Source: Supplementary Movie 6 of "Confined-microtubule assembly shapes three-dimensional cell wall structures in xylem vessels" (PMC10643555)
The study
The authors ask what the plant microtubule-associated proteins MAP70-5 and MAP70-1 do in Arabidopsis metaxylem vessel cells, where cell wall arches form over pits. They combine mutants, live imaging and assays with purified proteins.

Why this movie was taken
It is a cell-free gliding assay testing how MAP70-5 affects microtubules. Taxol-stabilised microtubules carrying ATTO565-labelled tubulin (the grey-scale signal) lie on glass coated with human kinesin-1 motors (GFP-kinesin-1, held by antibodies). With ATP, the motors propel them along the surface. Here the buffer contains recombinant GFP-MAP70-5 (2 µM in the methods); Supplementary Movie 5 is the control-buffer counterpart. Only the microtubule label is described for this movie; GFP-MAP70-5 itself is not shown. TIRF microscopy, single panel, 67 frames, one every 5 s (about 5.5 min). The delay between adding the protein and the first frame is not stated. Scale bar 10 µm.

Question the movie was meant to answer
How do the shape, paths and arrangement of gliding microtubules behave over time when MAP70-5 is present?

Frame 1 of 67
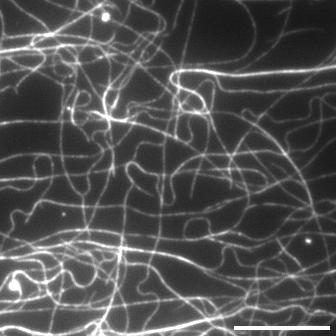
This is a stripped-down motility system: taxol-stabilised microtubules, surface-bound kinesin-1, ATP and MAP70-5. Each motor walks toward a microtubule's plus end, but because it is anchored to the glass, it pushes the filament along with its minus end leading. The leading tip finds its path by binding one motor after another. Taxol largely prevents growth and shrinkage, so changes in shape should come mainly from motor forces, filament stiffness and contacts between filaments. In other gliding assays, microtubules on their own usually follow fairly straight or gently curved paths. The test here is whether MAP70-5 changes how they bend and associate.

The filaments already form a dense, tangled network. Many run long and smooth, but others fold into hairpins and loops only about 1–3 µm across, which is tight for such a stiff polymer. Brighter strands that split into fainter ones suggest bundles, and several filaments converge on a splayed, star-like junction. Even one thick, bright strand makes a sharp U-turn. MAP70-5 may be softening or cross-linking the microtubules, though motors pushing against a stuck tip could also buckle them. The protein had been present for an unknown time, and a single frame cannot show gliding, so neither cause is established yet.

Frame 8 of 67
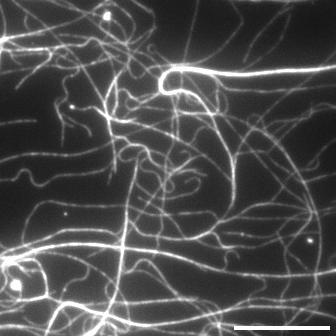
The kinesins are actively moving the microtubules, and in 35 s the tangle coarsens into fewer, thicker bundles with emptier ground between them. Free ends now track along their paths at roughly 0.2–0.3 µm/s, confirming gliding. The thick U-turn brightens, its bend widens, and a bundle continuous with it now sweeps down in a long curve. The upright bundle lower in the field also brightens, while many thin neighbours disappear. Taxol makes new growth an unlikely source of that signal, so filaments are probably zipping together, plausibly through MAP70-5 cross-links, while others glide out of view.

One thin filament on the left stays nearly straight, then develops a wave that deepens over about 10–15 s. This fits motor-driven buckling against a snagged stretch, so tight bends need not mean softened microtubules, although softening would make buckling easier. The star-like junction stays put as filaments around it leave, so it is probably pinned.

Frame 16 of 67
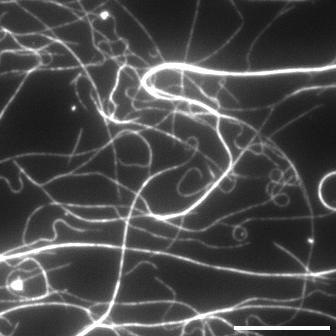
The kinesins now drive microtubules into two arrangements at once: bundles and small loops. The descending bundle's bright front advances roughly 10 µm in 40 s, then bends along a microtubule it meets, while the U-turn swings outward by about 2 µm and its lower limb separates into strands, confirming it is a bundle. The upright bundle's upper end first recedes; a thin microtubule then reaches it and appears continuous with it, so contacts seem to capture or steer passing filaments. MAP70-5 cross-linking could stabilise such contacts.

Elsewhere, single microtubules curl back on themselves. A hooked end in the central gap closes into a loop within about 25 s and partly reopens, while loops cluster along the thin arc and a separate ring about 1.5 µm across appears. Bundles curl too: at the edge of the field a thick one takes up a hoop about 4 µm across within 10–15 s. Loops with no obvious snag make buckling alone less convincing and favour softer filaments or self-adhesion by MAP70-5, though defective motors or hidden pinning could also bend tips. The control-buffer movie holds a denser network yet few such loops, so crowding alone is a poor explanation.

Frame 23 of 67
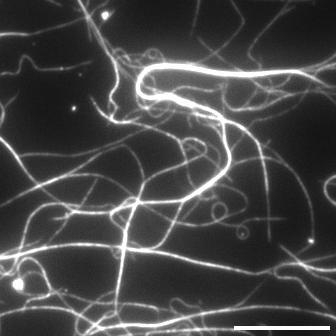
Kinesin keeps feeding the bundle through the U-turn, where it now divides into two streams. From the fork below the bend, a new front first follows the thin arc, then leaves it and glides almost straight for several micrometres at about 0.3 µm/s, so contact guides a bundle without holding it permanently. The older stream reaches the upright bundle, where some strands cross and others curl back onto it. The U-turn's lower strands draw together, consistent with MAP70-5 cross-linking, while its upstream limb now splays into finer strands, either fraying or still being joined by incoming microtubules.

The open hook straightens and disappears against the descending bundle, and the loop cluster on the arc disperses, so at least some bending is reversible. A new ring about 1.5 µm across forms nearby, while an older one persists. The thick hoop at the field edge also keeps its curvature, tightening slightly as it dims. Straight running by the new front therefore cannot be put down to bundling alone: a bundle can stay tightly curved, and others turn back on themselves, so thickness does not by itself set the path.

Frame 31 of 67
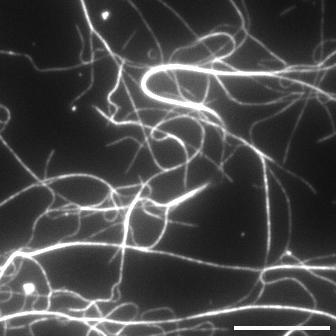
The U-turn's older curved stream drops out of view in its middle, because it either separates or bows off the glass. The curve thins to faint strands over about 15 s, leaving a gap of roughly 6 µm between the U-turn and a thick stretch that tapers toward the gap. Both sides of the gap blur as they dim, which suits a bundle rising out of the thin layer TIRF illuminates; a stretch of the transverse bundle also blurs and then returns sharp within about 10 s. Whether MAP70-5 contacts have let go is therefore open. The U-turn smooths but stays sharply bent, and its thick upstream part shortens, so its supply is probably running down.

The newer stream reaches the transverse bundle. There it meets a second bundle, folded into a hairpin, that has pushed in along the transverse bundle from the opposite side and brightens that stretch; motors may be driving it against its own fold. The upright bundle's thin lower end crumples into a zigzag, suggesting compression against an obstacle.

Both small rings disappear, one first uncurling into a hook, so the coils are reversible. The other leaves a fixed spot that lay inside it, making surface pinning a stronger candidate for that ring. Elsewhere, thin filaments curl into new, wider loops.

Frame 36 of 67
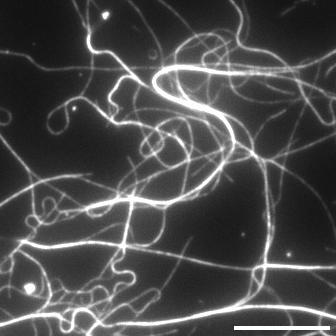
The bundle leaving the U-turn proves to be intact. Over about 15 s the gap persists, then within one 5 s interval a continuous thick curve some 10 µm long fills it, several times too fast for gliding. The bundle had probably bowed off the glass, beyond the thin layer TIRF illuminates, and then landed. A thin teardrop loop beside the star-like junction appears just as abruptly, and the transverse bundle's far left stretch vanishes within 5 s, so some apparent losses and arrivals may be lifting and landing.

Kinesin drives the lower stream across the upright bundle and onward beyond it, while the other stream merges into the bottom bundle, supporting persistent lateral association. The zigzag below the upright bundle widens into a serpentine, and the thick bottom bundle now buckles into tight waves. Compression can therefore fold bundles too, so bundling does not make them rigid; MAP70-5 may keep them pliable.

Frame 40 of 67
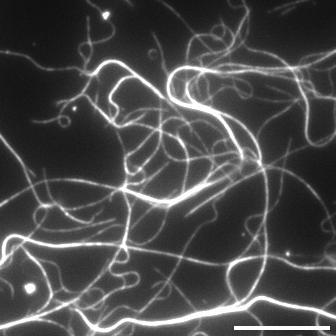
Kinesin now unravels some bundles while others keep merging. The stream that crossed the upright bundle loses its continuity, and within about 10 s its leading stretch frays into diverging strands. MAP70-5 cross-links, if present, therefore seem to hold reversibly, giving way when motors drive the strands along different paths. The reverse happens inside the U-turn, where thin microtubules first fan across the bend as separate strands, then gather into a second, inner curve.

A bundle that entered beyond the star-like junction runs against the U-turn's outer flank, and its bright rear follows at about 0.3 µm/s and bows into a broad arch. The bundle leaving the U-turn meanwhile sharpens from a smooth arc into straighter stretches joined at corners, and its outer corner dims and splays. This could be strain separating its strands or part of it lifting off the glass.

The bottom bundle's tight waves relax into a shallow curve within 20 s, so that buckling was reversible and probably ended when a snag released. At the far left of the transverse bundle, a sharply hooked stretch of about 4 µm appears within 5 s and then holds still, too fast for gliding and so more likely a landing. Even thick bundles can be held in a tight bend.

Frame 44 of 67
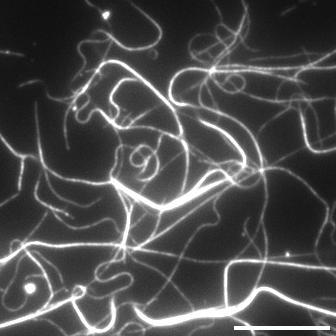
Kinesin now pulls some bundles taut while compressing others. The lower stream from the U-turn, which crosses the upright bundle (the crossing bundle), sharpens into a V, and the hairpin bundle on the transverse bundle squares into a corner, suggesting tension between pinned or entangled points. At the V's end nearest the U-turn, strands bow out sideways, probably because motors feed in length faster than it can leave. The bundle forming the broad arch peels away from the U-turn's flank and extends beyond it. The bottom bundle's wave steepens into a hump, so its earlier relaxation did not mean the snag had cleared for good. In the last 5 s the hump's crest disappears, and a gap of about 2.5 µm opens below the U-turn. Lifting beyond TIRF range is plausible, but breakage or separation remains possible.

The inner U-turn curve splays into strands, while below it a thin filament swings sideways and joins a neighbouring bundle, so association and dispersal continue together. Between the bundles, thin microtubules curl into a spiral about 2–3 µm across, and its outer end comes free of the crossing bundle. This fits MAP70-5-induced flexibility or self-adhesion, though a pinned tip could also coil.

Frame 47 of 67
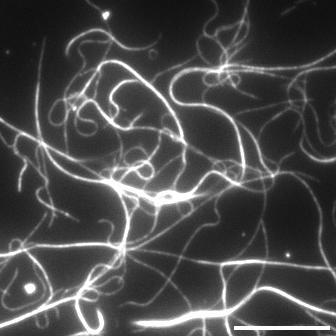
Kinesin now releases tension in the crossing bundle. Its V flattens within about 10 s, then the bundle opens around an eyelet and sheds small side loops, so slack apparently separates strands that tension had pressed together. MAP70-5 cross-linking could hold the remaining contacts.

The gap below the U-turn first persists, then closes into a continuous curve, favouring lifting and landing over breakage. Similarly, a bundle about 12 µm long appears within 5 s and reaches the crossing bundle, too fast for gliding. The hump has not reformed: its left limb curls inward while the bottom bundle's end straightens, making separation more likely there.

The spiral shrinks through a figure-eight to a ring against the crossing bundle, while a teardrop loop at the foot of the broad arch opens into a wide hook. Filaments therefore still coil and uncoil. Yet the upright arm rising from the crossing bundle's far end advances almost straight for 6–7 µm at about 0.4 µm/s, so MAP70-5 neither stops motors nor makes every filament curl.

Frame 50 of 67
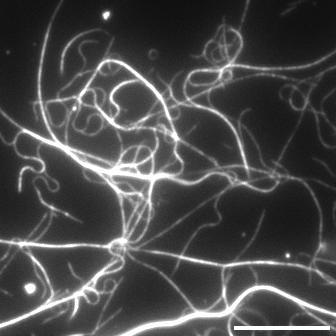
Kinesin now zips bundles together at one end of the crossing bundle while opening them along its lower side. Two bundles that crossed and diverged close their gap into a single Y-shaped merge, consistent with MAP70-5 reinforcing side-by-side contact. The upright arm joined to them runs out of the field, still at about 0.4 µm/s. The eyelet also closes, but the side loops below become a fan of strands converging on the lower node, where the upright bundle meets the transverse bundle, so some slack is taken up rather than lost.

Separation of the old hump looks firmer: its curled left limb uncurls and shortens into a stub while the bottom bundle's end glides away, so the two do not rejoin.

Thin filaments keep coiling. A hook at the foot of the broad arch winds into a spiral, and strands at a newer node on the U-turn's upstream limb gather into nested loops, plausibly because motors feed length into a pinned point. The ring on the crossing bundle gives way to a wider loop, so coils still loosen too.

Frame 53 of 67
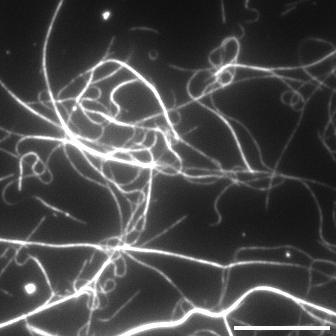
Kinesin now splits a bundle just upstream of the Y-shaped merge while the shared stem stays joined. The left arm is single for the first 5 s; by 10 s it shows a sharp lower strand and an upper one so blurred it was probably swinging or off the glass, and 5 s later both are sharp, the upper displaced by about 2 µm. Contacts reinforced by MAP70-5 would therefore have to yield locally under load, although the lower strand may also be a neighbouring thin filament straightening. The crossing bundle likewise loosens beyond the upright bundle, where its thick wave flattens into several thin strands.

Coils keep undoing themselves: the spiral at the foot of the broad arch opens and is gone within 10 s, and the nested loops at the upstream node thin to fewer, smaller ones. Below the crossing bundle, a serpentine filament's tail retraces its own bends at about 0.4 µm/s, so sharp curvature does not block gliding. By contrast, side loops near the lower node gather into a knot, suggesting a persistent snag.

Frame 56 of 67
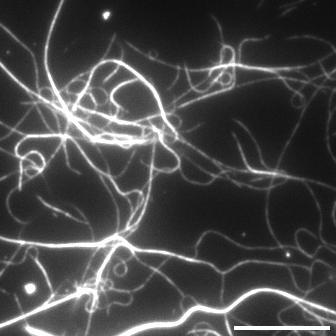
Kinesin now drags the crossing bundle sideways while the contacts holding it give way. The bundle peels off a node of radiating strands beside the Y-shaped merge and shifts steadily about 2 µm toward the broad arch over 15 s, ending sharply cornered and opened into eyelets. The two upper arms meet about 3 µm further upstream, so side-by-side contact re-forms there as it is lost below. Any MAP70-5 cross-links are therefore probably exchanging partners under load. The lower node is drawn into a peak, suggesting that the upright bundle transmits the pull.

At the crossing bundle's other end, a short bundle whose tip already touches its strands turns and runs along them for roughly 3 µm, at about 0.2 µm/s, while its tail follows. This is direct evidence for capture by alignment, though steric steering could also produce it. The knot near the lower node persists and sprouts loops, supporting a snag, whereas the nested loops at the upstream node again become fewer.

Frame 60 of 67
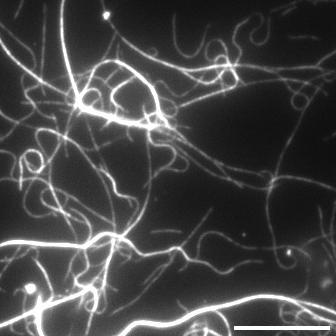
Kinesin now pulls the crossing bundle taut, and its strands zip back together. Over the 20 s the eyelets narrow, the lower strands move another 2 µm or so toward the broad arch, and by the end one bright, nearly straight bundle spans the arch's base. The earlier splitting was therefore reversible. Tension probably presses the strands together, and MAP70-5 could then reinforce their contacts. The bottom bundle's bends flatten too.

The node the crossing bundle left behind stays in place while a hooked filament is drawn in from its far side, its bend moving closer. This suggests a pinned crossing through which microtubules can still slide. Beside it, a tangle simplifies to a ring about 2 µm across.

At the knot on the U-turn's old upstream limb, a thin filament emerging from the knot is thrown into S-shaped bends 2–3 µm wide that deepen over about 15 s. Its visible length near the knot grows while its far tip barely moves in the last 10 s, so motors are probably pushing length against a held stretch. Bending here is therefore most simply buckling at a snag; softer filaments would fold this tightly more easily, but this filament does not show curvature arising without an obstacle.

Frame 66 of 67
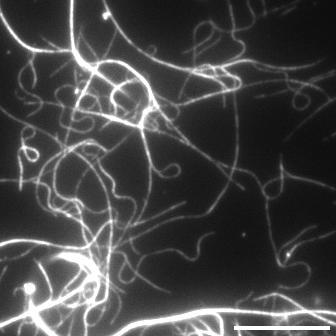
The taut bundle along the arch's base now gives way. Within 5 s the thick upper arm slips off the arch's lower left corner and the base thins to a narrower strand; 5 s later a bright strand cuts across inside the arch, then fades at its far end. This jump after slow tightening looks like release of stored tension, with MAP70-5 contacts, if they hold the bundle, yielding locally. The left arm stays attached, its contact re-forming a few micrometres upstream.

The transverse bundle, at the lower node, also loses continuity with its far wavy stretch. Beneath it a thick curved bundle appears within 5 s, too fast for gliding, so it probably landed from above the TIRF layer.

Kinesin still works: one long filament glides about 12 µm at roughly 0.4–0.5 µm/s, crossing the strands leaving the arch without merging, so contact does not guarantee capture. Meanwhile the ring beside the old node twists into smaller loops, and a side loop on the strand hanging from the arch's base opens and curls again. Bundling, release and coiling therefore persist without settling.

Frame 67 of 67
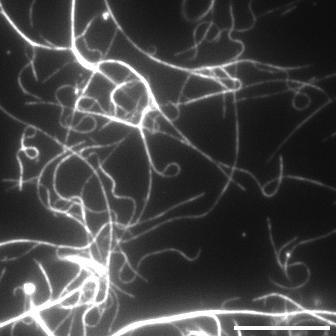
Kinesin keeps driving single microtubules while the thick arch-and-base framework holds its shape, so last interval's release does not spread. A local strain is released instead: below the base, two strands that bent together over a shared crest separate within 5 s. One is left with a free end, while the other swings out toward the arch's right corner. If MAP70-5 links joined them, those links gave way quickly.

The long filament between the arch and the far strands advances another 2 µm or so (about 0.4 µm/s), and the wavy filament's tail retraces its own bends at a similar speed, so curvature still does not stall gliding. Further out, one filament's tip crosses an arc without joining it, while the arc winds further toward a ring about 4 µm wide.

The movie ends with bundles, loops and free gliding coexisting. That is compatible with MAP70-5 making microtubules flexible and loosely adhesive. The control-buffer movie, which is more crowded but much less tightly bent, points the same way, although pinning and motor-driven buckling clearly contribute to individual folds here.

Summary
Surface-bound kinesin-1 spends ATP pushing stabilised microtubules minus-end first. Their paths then depend on stiffness, snags and contacts with other filaments, which MAP70-5 may change. At 0 s the microtubules already formed a dense network with hairpins, loops and some bundles. By 35 s it had coarsened into fewer, thicker bundles with emptier ground between them. From 75 to 150 s, bundles streamed through a sharp U-turn, captured or crossed other filaments, and thin microtubules curled into rings about 1.5 µm wide that later opened, while one thick bundle held a hoop about 4 µm wide. From 175 to 245 s, bundles buckled, frayed and merged again, one bowed into a broad arch, and some segments appeared too fast for gliding, probably landing on the glass. From 260 to 295 s, the bundle crossing the upright one split, shifted sideways and zipped taut; by 325 s it had abruptly given way. Free ends still glided at roughly 0.2–0.5 µm/s throughout. At 330 s, bundles, coils and freely gliding microtubules coexisted, so the network never settled.

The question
Largely answered for shape, partly for cause. With MAP70-5 present, microtubules keep gliding but often bend tightly, coil reversibly and associate into dynamic bundles. Frames 1, 16 and 44 show loops and spirals; frames 8, 31 and 56 show bundles; frames 44–67 show splitting, rejoining and release. Some paths stay nearly straight (frames 23 and 47). Filaments may align on contact (frame 56) or cross without merging (frames 66–67). In the control-buffer movie (Supplementary Movie 5), analysed the same way, bends tighter than 1.5 µm in radius take up about 2–3.5% of the traced length, against 4–10% here, although more filament lies in the field. Its parallel streams mostly resolve as separate filaments. Crowding therefore does not explain the loops. A later paper, citing the published measurements, reports a two- to threefold fall in persistence length in gliding assays with MAP70-5 (PMC11811878). Individual folds here still often have visible snags (frames 44, 60), MAP70-5 itself is not shown, and this compares one movie with one control, so direct cross-linking remains an inference.

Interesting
1. Bundles seem to leave and regain the surface (frames 28–37, 44–47, 64–65). Compression may bow them upward where motor attachment is sparse, or MAP70-5 may hinder kinesin binding. Landing is likely; the cause is uncertain. Alternate TIRF with confocal imaging and vary motor and MAP70-5 concentrations.

2. Tension seems to zip strands together, while slack or sideways load opens them (frames 47–60), with sudden release at frames 61–62. Contacts may be weak individually but strong collectively. Confidence is moderate, because tension is inferred from shape. Pull bundles with optical tweezers while imaging GFP-MAP70-5, and compare with a crowding agent lacking it.

3. Some filaments follow sharp bends without obvious stalling, their tails retracing each curve (frames 53, 67), so tight curvature is tolerated. Whether it can arise without an obstacle is not settled here, because the clearest new bends grow beside knots (frame 60). In the low-density MAP70-5 movie (Supplementary Movie 8), well-separated filaments are more curved than in its control (Movie 7), and one ring about 8 µm wide persists throughout without neighbours. Confidence is high for gliding through bends and moderate for added flexibility, since few filaments are involved. Track isolated, polarity-marked microtubules at several MAP70-5 doses, and measure persistence length from thermal fluctuations without motors.

